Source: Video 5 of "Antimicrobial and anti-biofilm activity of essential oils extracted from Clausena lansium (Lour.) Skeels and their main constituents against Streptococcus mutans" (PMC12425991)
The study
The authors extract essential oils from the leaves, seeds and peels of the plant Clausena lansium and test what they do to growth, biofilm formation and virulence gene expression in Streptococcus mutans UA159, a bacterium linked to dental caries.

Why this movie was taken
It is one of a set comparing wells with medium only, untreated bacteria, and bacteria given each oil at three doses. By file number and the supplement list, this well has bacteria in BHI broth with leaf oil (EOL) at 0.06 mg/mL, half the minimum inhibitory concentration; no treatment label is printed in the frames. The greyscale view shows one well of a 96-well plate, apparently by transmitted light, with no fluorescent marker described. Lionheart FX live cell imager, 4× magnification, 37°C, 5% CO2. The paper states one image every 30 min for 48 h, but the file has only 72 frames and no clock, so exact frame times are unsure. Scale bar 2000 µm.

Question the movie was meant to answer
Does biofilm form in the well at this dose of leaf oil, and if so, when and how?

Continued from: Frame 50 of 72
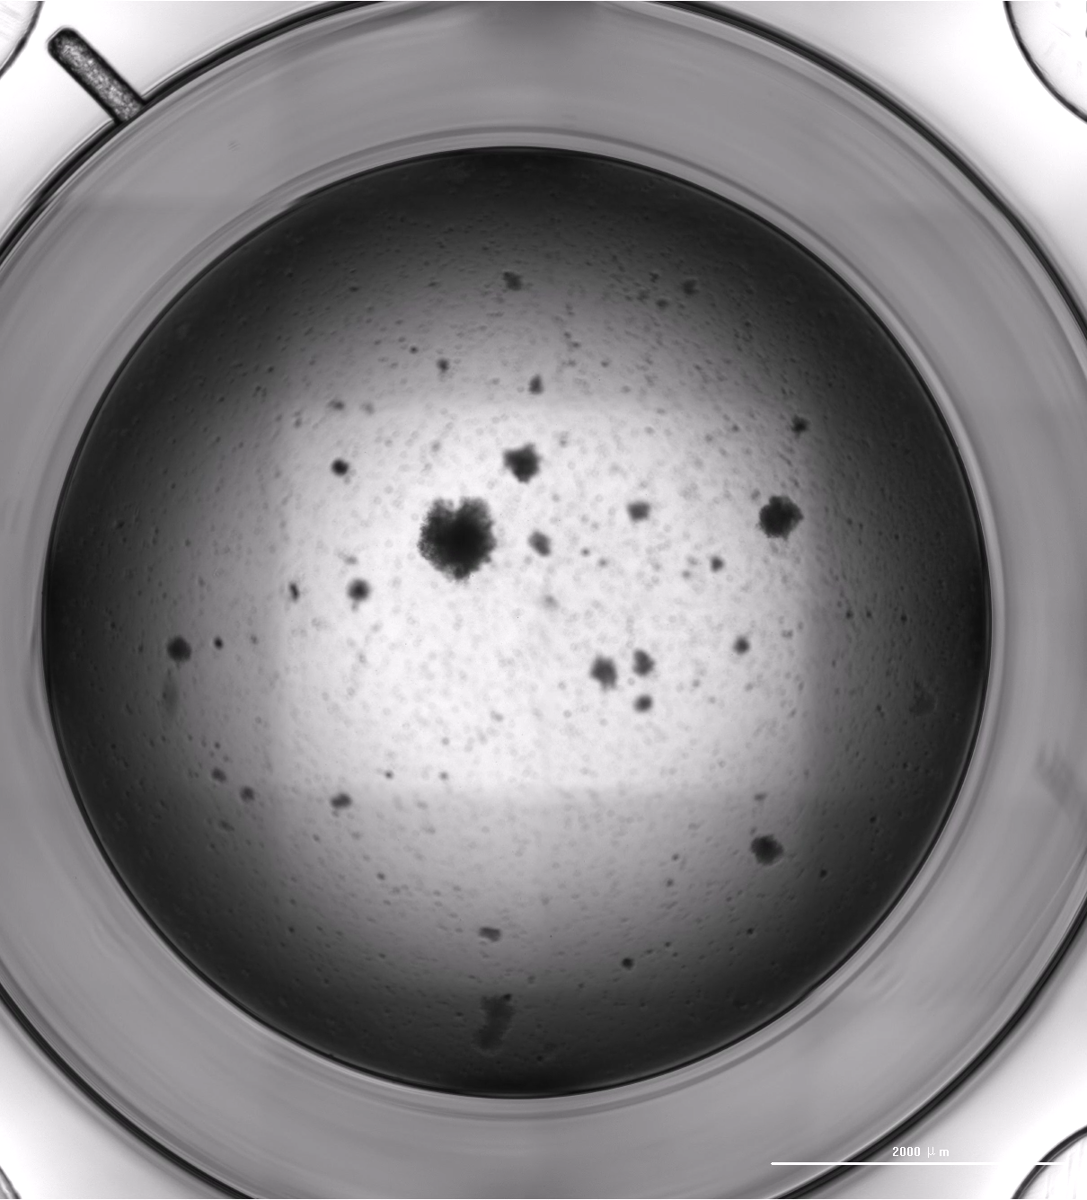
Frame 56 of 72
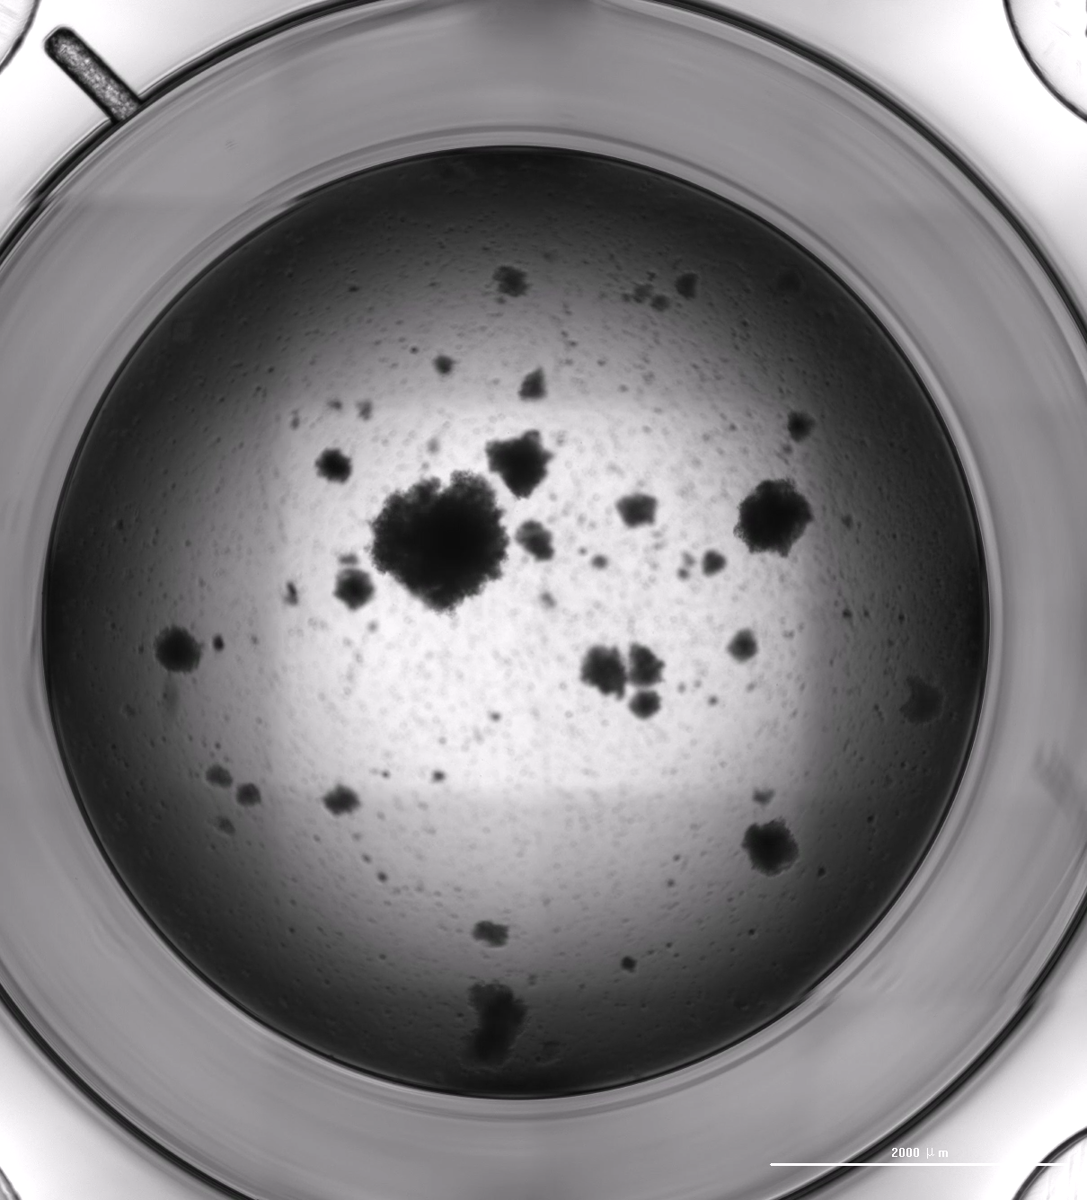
Streptococcus mutans keeps its microcolonies expanding fast at roughly 27.5 to 37 h. The oldest colony widens from about 500 to 930 µm. Its free lobed edge advances faster than before, but its area now doubles a little more slowly, roughly every 1.8 to 2.4 h, as expected if growth is shifting toward the rim. Most younger colonies grow three- to nearly fivefold in area, at least as fast as the oldest, so size differences reflect when each was founded more than how fast it grows. That fits delayed or sparse founding under the oil, since growth, once under way, is brisk.

The oldest colony spreads mostly away from its near neighbours, and its facing edge advances least. In the close trio, two members nearly meet along flattened faces. Shared nutrient depletion, lactic acid or crowding could slow facing edges, but uneven attachment could too.

The fused patch near the well edge also darkens and expands, so growth is not limited to the centre. Static specks and clear broth remain between colonies, so biofilm is patchy, and the large central colonies have not yet merged.

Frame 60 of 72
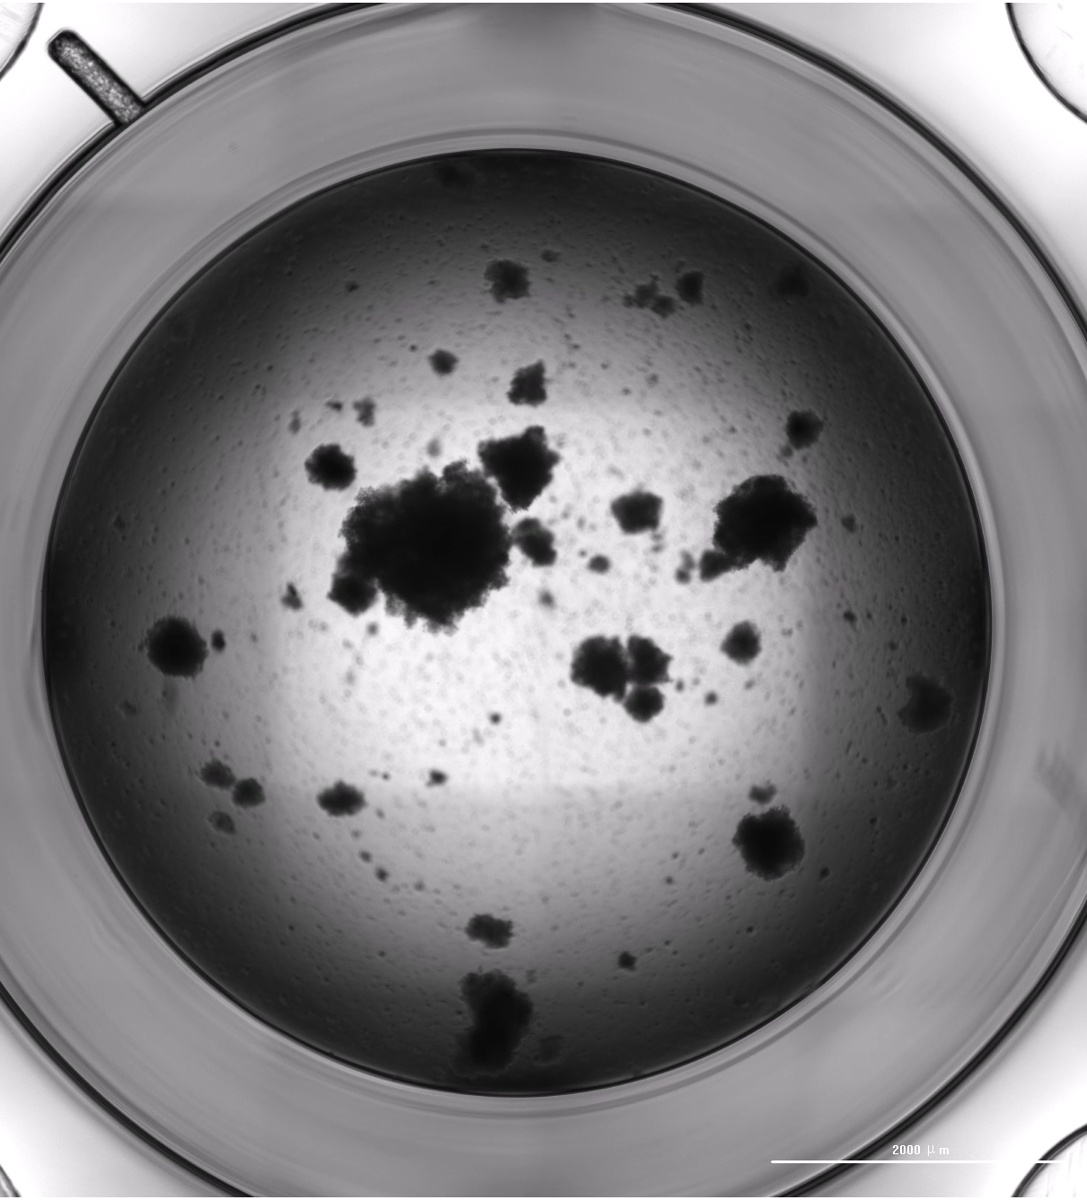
Streptococcus mutans is now joining its large microcolonies into bigger biofilm patches, at roughly 29.5 to 40 h. From about frames 57 to 58 the oldest colony overruns a tiny focus and fuses with the small colony beside it, and by frames 59 to 60 it also touches two neighbours on its crowded side; another large colony meets a small one by frames 59 to 60. The neighbours barely move, so outward growth, not drift, closes the gaps. Adhesins and any glucan probably bind the edges, although overlap at different heights could look similar.

The oldest colony lengthens from about 930 to 1160 µm, but its area doubling slows to roughly 3.5 to 5 h. Small isolated colonies still roughly double in area over the same interval, so the slowdown reaches the largest colony first. Growth limited to a nutrient-fed rim, with starvation and acid inside, explains that better than depletion of the whole well. The free front still advances quickly, with paler, probably thinner lobes.

Facing colonies evidently do not always block each other, which weakens my inhibition idea, though the close trio still shows clefts. Clear floor between patches means no continuous film yet.

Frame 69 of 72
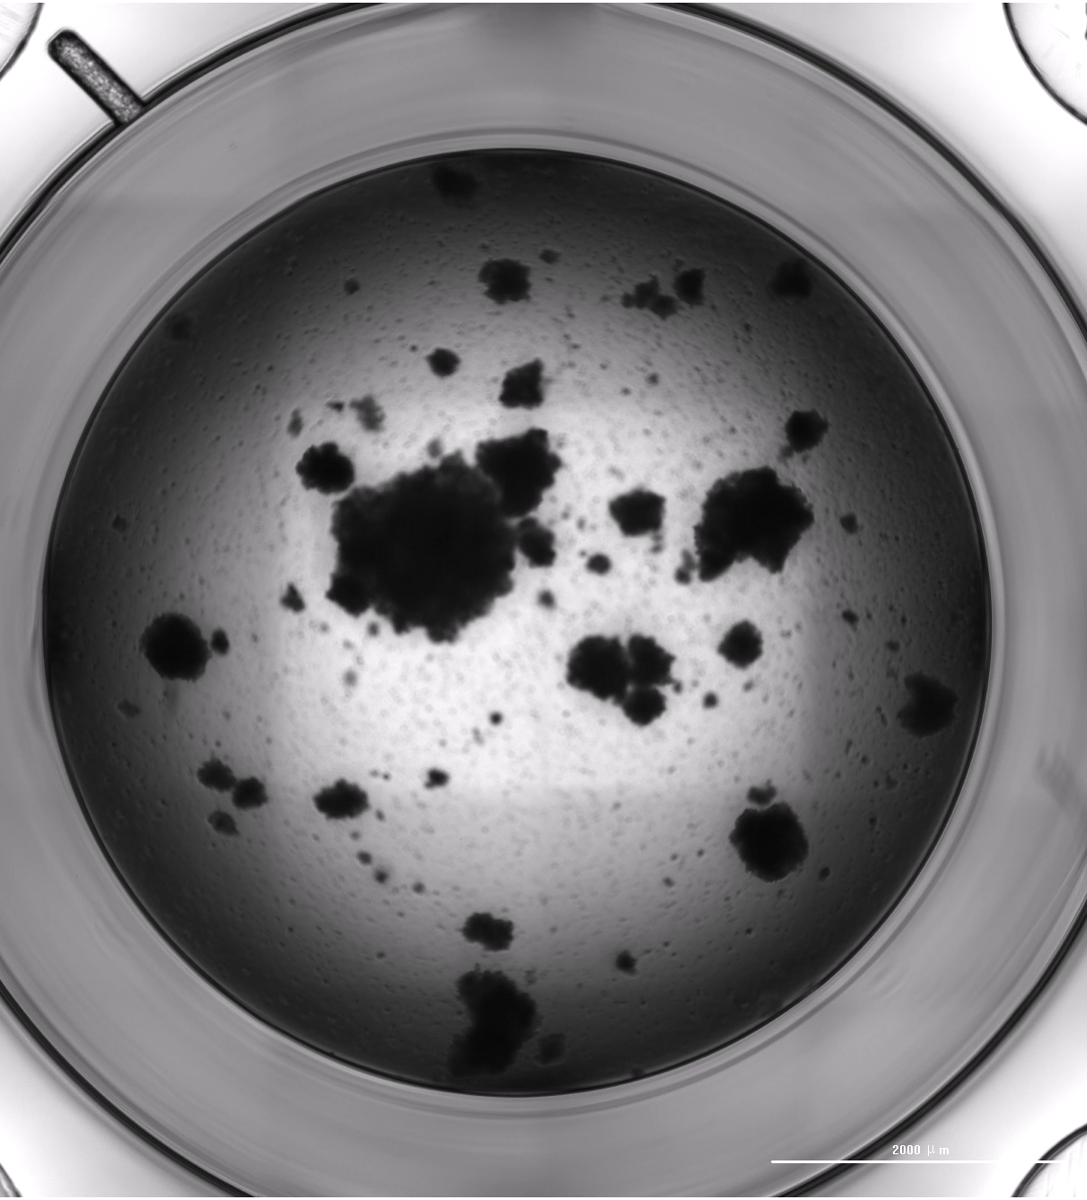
Streptococcus mutans is leaving rapid expansion and approaching a plateau, at roughly 34 to 46 h. The oldest colony lengthens from about 1160 to 1320 µm and its area rises only about a quarter over 4.5 to 6 h, mostly by frame 65. Its pale outer lobes darken, suggesting that cells and matrix thicken behind a slowing front, although slight defocus smooths the rim.

Isolated smaller colonies gain about 30 to 50% in area, but nearly all of it by frame 65; afterwards they add only a few percent while the oldest adds 7 to 8%. The other large colony expands toward the well centre and becomes fully continuous with its small neighbour. Because isolated colonies slow too, well-wide sugar depletion and lactic acid buildup now probably add to crowding and interior starvation, but none is measured.

Most colonies hold their places and the floor between them stays clear. One small colony beside the oldest is an exception: from about frame 68 it blurs, pales and shifts slightly toward its big neighbour while colonies next to it stay sharp. It is probably peeling partly off the floor, a small sign of local detachment. The biofilm is therefore dense but patchy.

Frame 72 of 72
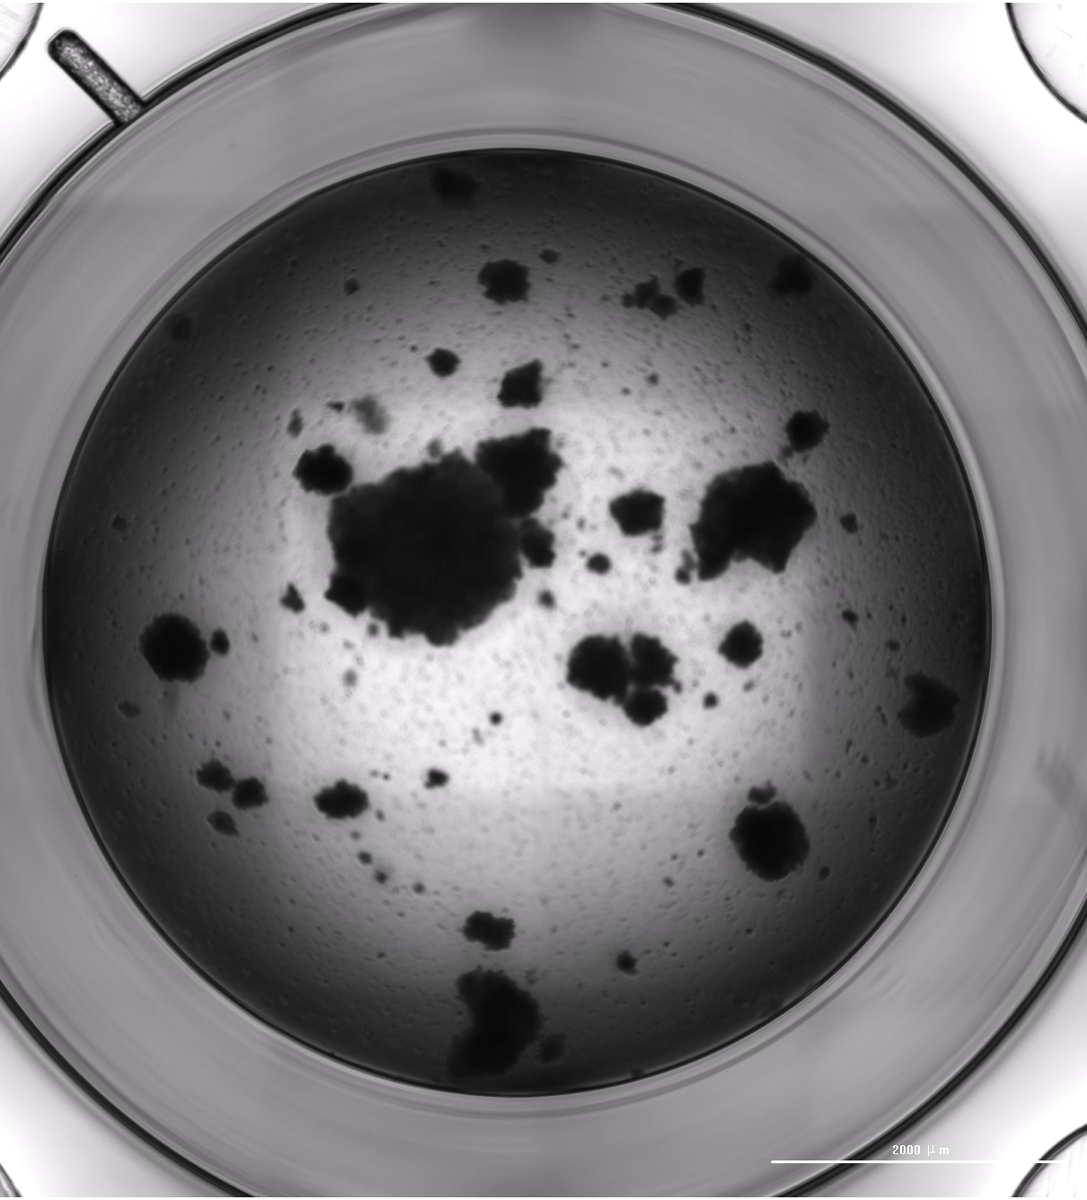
Streptococcus mutans ends the recording, at roughly 35.5 to 48 h, with a patchy biofilm in which mainly the largest colonies still spread. The oldest lengthens from about 1320 to 1390 µm and gains about 9% in area, pressing closer against its small neighbours, and the other large colony gains about as much. Most isolated colonies add 5% or less, some none, so defocus alone does not explain the widening. The small loosened colony continues to blur and pale, which suggests that it is lifting further from the floor.

The contrast in spread argues against sugar depletion stopping growth everywhere. Large colonies may keep dividing slowly at the rim, or spread as their tall, matrix-bound mass slumps outward; height and viability are not visible here.

Biofilm therefore does form at this dose: separate foci become evident from about 13 to 21 h, expand rapidly, and join locally without covering the floor. The untreated well clouds within a few hours and is nearly black by about 6.5 to 9 h, so half-inhibitory leaf oil goes with a delay of many hours and with clumped colonies in clear broth instead of well-wide growth. The full inhibitory dose yields only a few colonies, appearing near frames 57 to 60, and the highest dose none. That dose order makes the oil the likely cause, though each condition is a single well.

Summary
*Streptococcus mutans* grows here as attached microcolonies, probably because adhesins and any glucan matrix keep dividing chains together instead of releasing them into the broth, which stays clear throughout. No biofilm is visible through frame 23 (about 11 to 15 h), whereas the untreated well clouds from frames 4 to 5 and is nearly opaque by frame 14 (6.5 to 9 h). The first convincing founder, faintly present from about frame 9, darkens clearly in place from about frames 27 to 32 (13 to 21 h), and more foci follow by frame 41 (20 to 27 h). The colonies then expand rapidly with lobed rims. The oldest doubles its area in roughly 1.5 to 2 h up to frame 50 and 1.8 to 2.4 h up to frame 56 (27.5 to 37 h). Two foci near the well edge fuse by frame 50, and the oldest colony joins a neighbour at frames 57 to 58. Growth slows first in the largest colony and then, after about frame 65, almost stops in the smaller ones, probably through interior starvation, sugar depletion, acid buildup or crowding. By frame 72 (35.5 to 48 h) the oldest colony is about 1200 µm in mean width and 1390 µm at its longest, one small colony appears to be peeling from the floor, and the floor between colonies remains clear. Leaf oil at this dose probably delays and thins out founding, but once established, colonies grow vigorously.

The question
Yes, biofilm forms in this well. It appears late, from about 13 to 21 h, as separate foci that enlarge in place and merge locally without making a continuous film. Frames 1 and 23 show no visible biofilm, frame 41 shows scattered foci, frame 60 shows large and joining colonies, and frame 72 shows the patchy endpoint.

The movie answers clearly whether and how biofilm forms, but only partly when, because frame intervals are uncertain and attachment is invisible at 4×. Alone it cannot show that the oil caused the delay. The companion wells support that reading: medium alone stays clear, untreated bacteria darken the whole well within hours, the full inhibitory dose shows only a few colonies from about frames 57 to 60, and the highest dose shows none. Each is a single well, treatments are inferred from file numbers, and in the untreated well transmitted light cannot separate cloudy broth from biofilm.

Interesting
1. *Few, staggered founders in clear broth.* A few dozen colonies grow while many faint specks stay static. The specks are missing from medium alone and from the highest oil dose, so neither condensation nor oil droplets alone explains them; stalled bacterial clumps, perhaps with bound oil, are possible. Tolerant cells, survival of a few, recovery as volatile oil is lost, or even a contaminant could explain the founders. The pattern is clear; its cause is not. Replicate wells, viability stains, sequencing of picked colonies and retesting their oil sensitivity would separate these.

2. *Uneven contact between colonies.* The oldest colony spreads mostly away from crowded neighbours, and the close trio keeps narrow clefts, yet other pairs join, including the edge pair that fuses early. Local acid or nutrient gradients could restrain facing edges. I am moderately sure of the pattern and unsure of the mechanism. pH-sensitive dyes, buffered broth and controlled colony spacing would test it.

3. *Size changes the order of slowing.* From frames 56 to 60 the oldest colony grows proportionally slowest, yet after frame 65 mainly the two largest colonies keep spreading, by about 10% in area over the last three frames. This could be rim division or slumping of a tall mass. Confidence in the pattern is moderate and in its cause low, because the late change is small and the rims are slightly defocused. Confocal height maps with growth and viability labels would distinguish them.

